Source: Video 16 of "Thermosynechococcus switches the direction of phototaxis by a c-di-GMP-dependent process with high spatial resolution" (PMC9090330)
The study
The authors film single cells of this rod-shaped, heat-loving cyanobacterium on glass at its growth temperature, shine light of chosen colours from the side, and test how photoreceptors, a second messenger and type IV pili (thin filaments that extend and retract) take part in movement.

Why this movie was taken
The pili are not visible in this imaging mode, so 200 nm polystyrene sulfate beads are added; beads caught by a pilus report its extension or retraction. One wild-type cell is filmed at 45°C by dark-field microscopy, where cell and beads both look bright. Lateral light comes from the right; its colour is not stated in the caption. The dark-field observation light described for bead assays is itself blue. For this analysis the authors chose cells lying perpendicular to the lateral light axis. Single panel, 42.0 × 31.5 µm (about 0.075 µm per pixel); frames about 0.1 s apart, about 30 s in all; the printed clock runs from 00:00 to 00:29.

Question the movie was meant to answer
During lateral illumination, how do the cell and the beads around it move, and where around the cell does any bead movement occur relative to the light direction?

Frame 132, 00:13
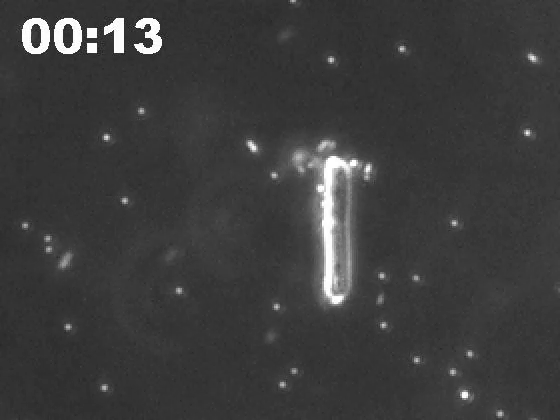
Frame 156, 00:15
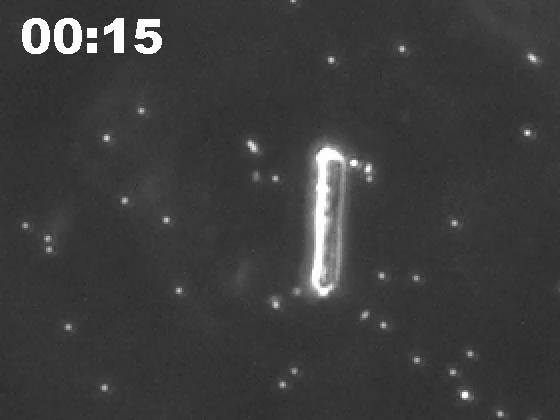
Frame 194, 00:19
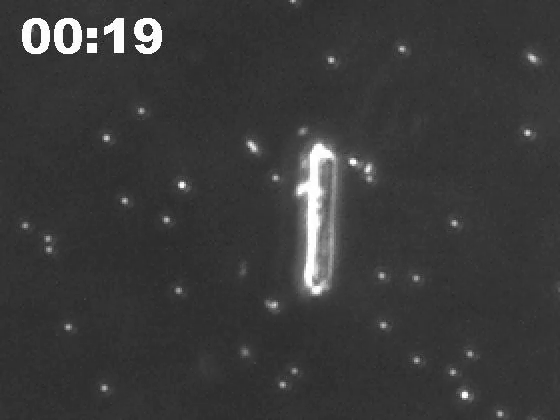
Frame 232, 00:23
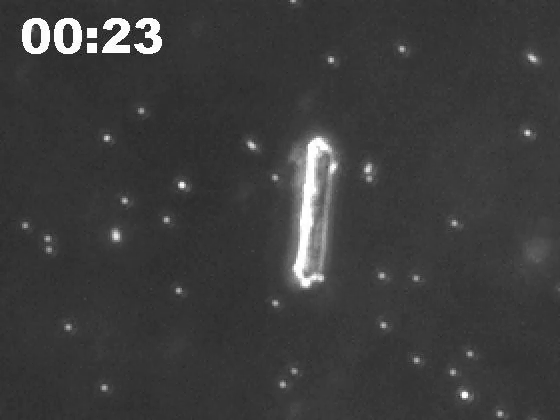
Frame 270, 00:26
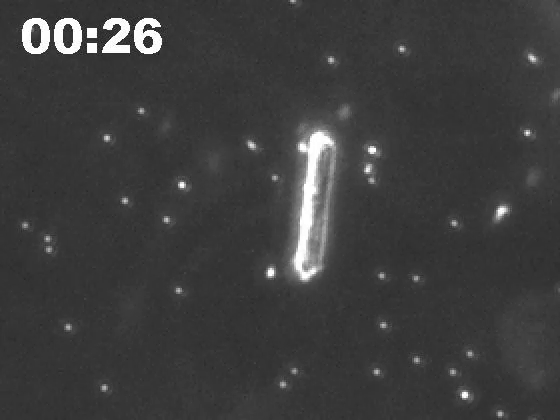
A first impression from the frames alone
Several beads collect on one tiny glass patch next to the cell's recent footprint. Seen: beads settle one after another (about frames 103, 120, 129 and again near 270) within a patch of roughly 2 µm beside the lit corner, and most stay fixed as the cell moves off. Other beads land singly and sparsely across the field. The leading pole's lit corner was at or next to this spot around 00:07-00:09. Inference: the cell may leave sticky material there (exopolysaccharide, shed pili) or lit-side pili may deliver beads and deposit them. The notes call the beads stuck but do not explain the clustering.

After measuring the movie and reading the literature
Beads left on glass behind a cell's pole
As one light-avoiding cyanobacterium crept away, five small beads came to rest on a 2-micrometre patch of glass beside the corner it had just left; some were probably dropped by the cell and others drifted in, and nothing measured shows that the cell had made the glass sticky.

What could not be tested comes first. The set has no bead movie of a pilus mutant, no polysaccharide stain and no bead-covered glass filmed before a cell came. The cause of this cluster is therefore inferred.

The observation is real. Five beads, not four, come to rest beside the corner that the cell is leaving, at frames 99, 102-103, 119, 131 and 269-270, within about 2 µm. Four of five remain. Bead C is pulled about 1 µm to the lit corner at up to about 3.4 µm/s. That is at the fast edge of the paper's retraction speeds, so a lit-side pilus is the likely cause. It is one event; the authors' rose plots have small sectors on that side as well.

Landings are unevenly spread. Within 5 µm of a pole, six lie on the rear side and one on the front, where about 0.6 each would be expected from distant glass. Front beads tend to be caught on the cell, and the patch was chosen after viewing, so this is a description rather than a clean test. It fits both beads dropped at the rear and a sticky wake.

Individual beads separate these ideas only in part. B and C appear at the rim as the pole recedes, which suits beads dropped from the stock that pili gather at poles. A is ambiguous, since a free bead hovers there just before. D and E arrive blurred and mobile, so they were not seen to leave the cell. E lands 2.6 µm away on glass the cell never covered. At the lower pole a bead reaches the trailing corner and one is left as the pole withdraws. In video 15 one of two cells leaves beads beside its former flank.

Evidence for a cell-made adhesive is thin. Doublet and E are held like beads on untouched glass; D creeps, but so does a bead far from the cell. Labelled pilin leaves no visible residue behind the one cell that could be measured. Beads also settle as a close pair 24 µm from any cell. Against my own reading, two later landings beside the first pair are improbable by chance (P = 0.001, post hoc), and the old footprint was exposed too briefly to rule out stickiness.

The modest conclusion is that a moving, bead-laden pole probably leaves beads behind, a side effect of the reported pole accumulation. A sticky footprint remains possible and unsupported. Slime laid by gliding cyanobacteria is already a published idea.

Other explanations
1. Sticky footprint made by the cell (polysaccharide), about 15%. For: 4 of 5 arrivals in the former footprint; 6 of 7 near-pole landings on the rear side. Against: E is outside it; beads there are held as on untouched glass, D excepted; 0 landings in the footprint beyond 2 µm from the body, but only 0.3 expected over 951 µm² s, so this is no real refutation.

2. Shed pili hold the beads, about 5%. Against: vacated zone in video 20 returns to 37.7 (reference 37.2, early 77). One cell, 7 s, and single filaments may be too dim.

3. Pre-existing coating defect or bead-to-bead sticking, about 15%. For: a pair 0.9 µm apart, (47,237) and (48,249), lands 24 µm from the cell (chance P = 0.09); E sits on glass never covered. No bead was there before the cell came, though for only a few seconds.

4. Lit-side pili extend and place beads, about 5%. B's outward step cannot be told from release. Bead C's later pull shows that a lit-side pilus may act (1 event, inferred). Figures 7G and 8F have small rear-side sectors.

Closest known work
Nearest: PMC9090330 (source, opened). Same: cells, beads, pilus-dependent accumulation at poles. Left as new: only that some beads stay on the glass when the pole moves off (this patch, 1 lower-pole event, 1 flank in video 15). PMC8609350 (opened): slime and following of previously laid slime; no bead passage. PMC9239167 (opened): pilus motors coupled to polysaccharide deposition in Nostoc; no bead landing. PMC12288463 (opened): review; slime likely helps Synechocystis move; cites Nakane & Nishizaka 2017, the original bead assay, not found and not read. PMC7690835 (opened): review, no bead or trail passage found. PMC6215810: seen in search 31, not opened; Zhao 2013 'Psl trails' seen only as a citation.

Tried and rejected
Old-footprint landing density: underpowered (0.3 expected, 0 seen). Jitter as a gel or tether test: no consistent difference. Automated landing map in video 15: contaminated by beads on cells. Beads (382,275) and (383,325) uncovered by the cell are not in themselves evidence of stickiness: about 20 static beads at the start over 1,323 µm² predict about 1.3 in the swept area; the origin of (382,275) is hidden by rim glare. Correction to the first version: 10, not 9, checked landings lie more than 4 µm from the body. The last-frame registration value in a check is a false match; control beads move 38 nm or less.

